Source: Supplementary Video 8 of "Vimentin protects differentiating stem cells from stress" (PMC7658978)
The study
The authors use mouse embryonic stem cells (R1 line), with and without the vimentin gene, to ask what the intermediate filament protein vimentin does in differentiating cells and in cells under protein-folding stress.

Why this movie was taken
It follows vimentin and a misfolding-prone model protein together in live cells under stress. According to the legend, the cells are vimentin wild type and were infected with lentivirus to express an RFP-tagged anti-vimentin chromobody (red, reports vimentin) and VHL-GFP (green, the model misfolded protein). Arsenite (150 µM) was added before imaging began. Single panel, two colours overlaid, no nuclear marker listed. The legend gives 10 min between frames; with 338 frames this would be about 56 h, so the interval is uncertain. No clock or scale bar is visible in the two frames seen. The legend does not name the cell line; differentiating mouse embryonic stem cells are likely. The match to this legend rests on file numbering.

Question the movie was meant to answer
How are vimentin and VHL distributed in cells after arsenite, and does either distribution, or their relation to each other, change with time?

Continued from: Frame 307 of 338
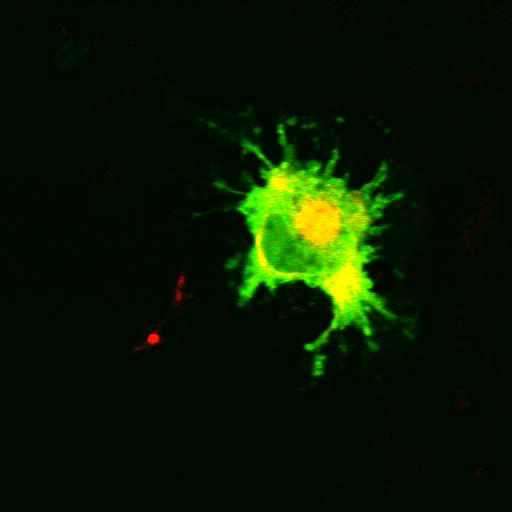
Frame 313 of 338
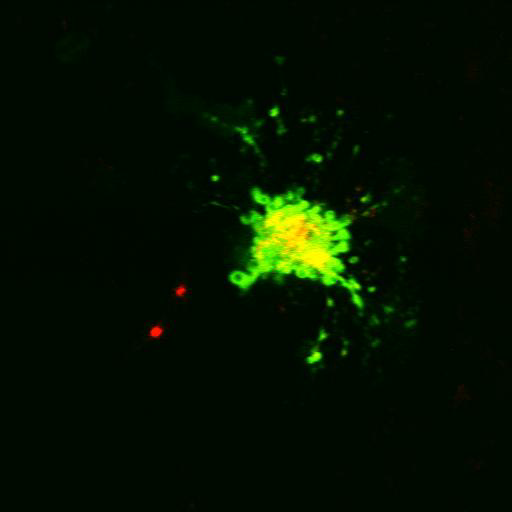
The large cell passes from rounding into blebbing and is probably dying. Its body keeps shrinking, and from mid-interval the margin breaks into many small rounded blebs, as expected when actomyosin contraction squeezes a weakened cortex. Apoptosis is a good candidate, but without a caspase or membrane-integrity marker the death pathway stays open. Several blebs show VHL as a rim around a dimmer centre, so VHL may lie near their membrane or be excluded by a vacuole. The retraction fibres fragment into VHL-bearing beads left outside the body.

The nucleus stops standing out as a VHL-poor area around mid-interval, while a shrinking vimentin-poor area remains in its place until just before the end. VHL entry, nuclear shrinkage or overlying cytoplasm could each explain this. The vimentin arc shortens with it and is lost as a distinct structure. The juxtanuclear mass merges with the incoming tail clump, loses its round boundary and becomes patchy, so its resistance to compression was temporary. VHL and vimentin now overlap through most of the body, but such crowding cannot show that vimentin captured VHL. The two reporters lose about half their summed signal in step with the cell's area, so a shrinking slice through a rounding cell or some leakage could contribute. The body's sustained brightness still argues against complete rupture.

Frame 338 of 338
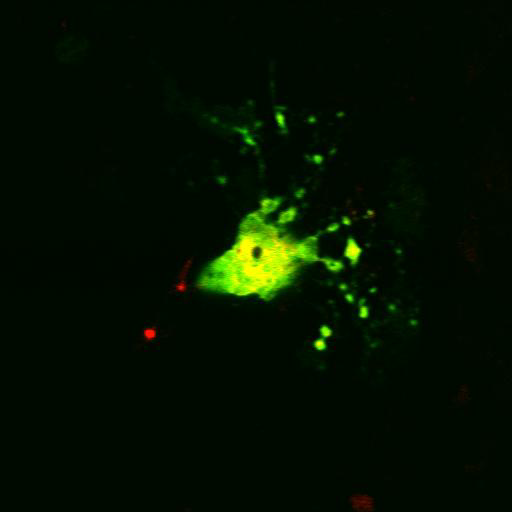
The large cell stops blebbing and flattens into a smoother, angular shape, so my reading of it as probably dying was too strong. Its blebs first enlarge. A smooth, VHL-filled, vimentin-poor swelling forms early on one flank, fades and returns. Over roughly the last ten frames most blebs give way to a smoother margin with broad, angular extensions, one of which finally replaces the swelling. The footprint nevertheless stays near its size during blebbing, under a quarter of the formerly spread cell, so respreading has at most begun. A regained actin cortex and adhesion would fit, and VHL still fills the body. Beaded remnants of the old periphery stay outside.

Mitosis could also round, bleb and reflatten a cell. However, a dividing cell in a movie of this study with no stated arsenite goes from an intact nucleus to two daughters in about four frames and keeps a compact vimentin mass. This cell stays collapsed for about thirty frames, loses its mass and shows no clear second daughter. A prolonged mitosis without division remains possible, because arsenite arrests mitosis in other cells (PMC1570045); without a DNA marker this is a guess.

Vimentin remains mixed with VHL through the body, with no recognisable juxtanuclear mass or cables rebuilt. The small dark hole excludes both proteins and is probably a vacuole. The movie ends without a distinct vimentin-caged VHL inclusion; their late overlap could reflect compaction.

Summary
(Times assume the uncertain 10 min interval.) Vimentin filaments are moved and bundled by motors and crosslinkers, while chaperones and proteasomes normally limit misfolded VHL; arsenite stresses this system. At first (frames 1-26, 0-4 h) the large cell is spread and motile, with grainy vimentin, a weak central focus and dispersed VHL. By frame 112 (about 18 h) vimentin forms a perinuclear aster, and by frame 155 (26 h) a juxtanuclear mass plus two outer stars. From frames 203 to 289 (34-48 h) the mass persists, probably anchored at the centrosome, beside a kidney-shaped nucleus, while outer bundles repeatedly dissolve and re-form. VHL brightens but stays mostly diffuse. Between frames 293 and 303 (49-50 h) the cell retracts in two steps. It then rounds and blebs by frame 313 (52 h), losing the distinct mass and nucleus. It flattens into an angular shape by frame 338 (56 h) without enlarging. A strongly expressing neighbour rounds up early and probably dies.

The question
The movie answers this partly. Vimentin clearly changes, from a grainy distribution with a weak focus (frames 1, 24) to a juxtanuclear mass with stars and cables (frame 155), then a compact mass with changing outer bundles (frame 246). VHL stays largely cytoplasmic and poor in the nucleus, with a few tiny specks mostly outside dense vimentin. VHL is modestly enriched at the central focus and mass, about 1.4-1.6 times the surrounding area (which includes part of the nucleus) from frames 31 to 289, but not at equally bright outer stars, so bleed-through is unlikely to explain it. That excess does not grow: the focus is the brightest VHL site early, whereas later the cytoplasm across the nucleus is brighter, and the excess nearly vanishes when the cell retracts (frame 303). In the companion arsenite movie, synphilin at the vimentin mass rises from about 1.3 to 2.1 times its surroundings, so selective capture is detectable when it occurs. The broad overlap after collapse (frames 303-338) could be crowding. The legend reports VHL aggregates being brought to a juxtanuclear vimentin cage; this cell shows vimentin collapse and soft VHL enrichment, but no distinct caged inclusion. One main cell, no matched untreated or vimentin-null control, and rising reporter signals prevent attributing the changes to arsenite.

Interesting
First, vimentin forms several star-like centres without matching VHL, and these later become strands or bundles. Compact juxtanuclear masses also occur in chromobody-labelled cells of this study with no stated arsenite, so arsenite is not required for them; vimentin may condense independently of this cargo, or the chromobody may crosslink it. I am confident of the pattern, not the cause. Endogenously tagged vimentin, chromobody-only and untreated cells, plus nocodazole or dynein inhibition, would test it.

Second, the nucleus cups around the vimentin mass, and its notch flattens when the cell retracts (frame 303). The mass may indent it with help from cell tension, although the nucleus could be lobed already. Most nuclei beside similar masses in the cells without stated arsenite stay oval, so a mass alone need not cause cupping. Confidence is moderate. DNA, lamin and centrosome markers in 3D, blebbistatin and vimentin-null cells could separate these.

Third, the cell rounds, blebs, then regains a smooth, angular margin, so collapse was not simply terminal. Ordinary mitosis is unlikely: collapse lasts about thirty frames, against about four for a division seen in cells without stated arsenite, and the vimentin mass is lost rather than kept. Recovery from toxic contraction, or an arsenite-prolonged mitosis without division (arrest is known in other cells, PMC1570045), could explain it. I am fairly sure of the shape sequence, but not of recovery or its cause. A DNA marker, caspase and membrane-integrity reporters, and longer imaging would decide.

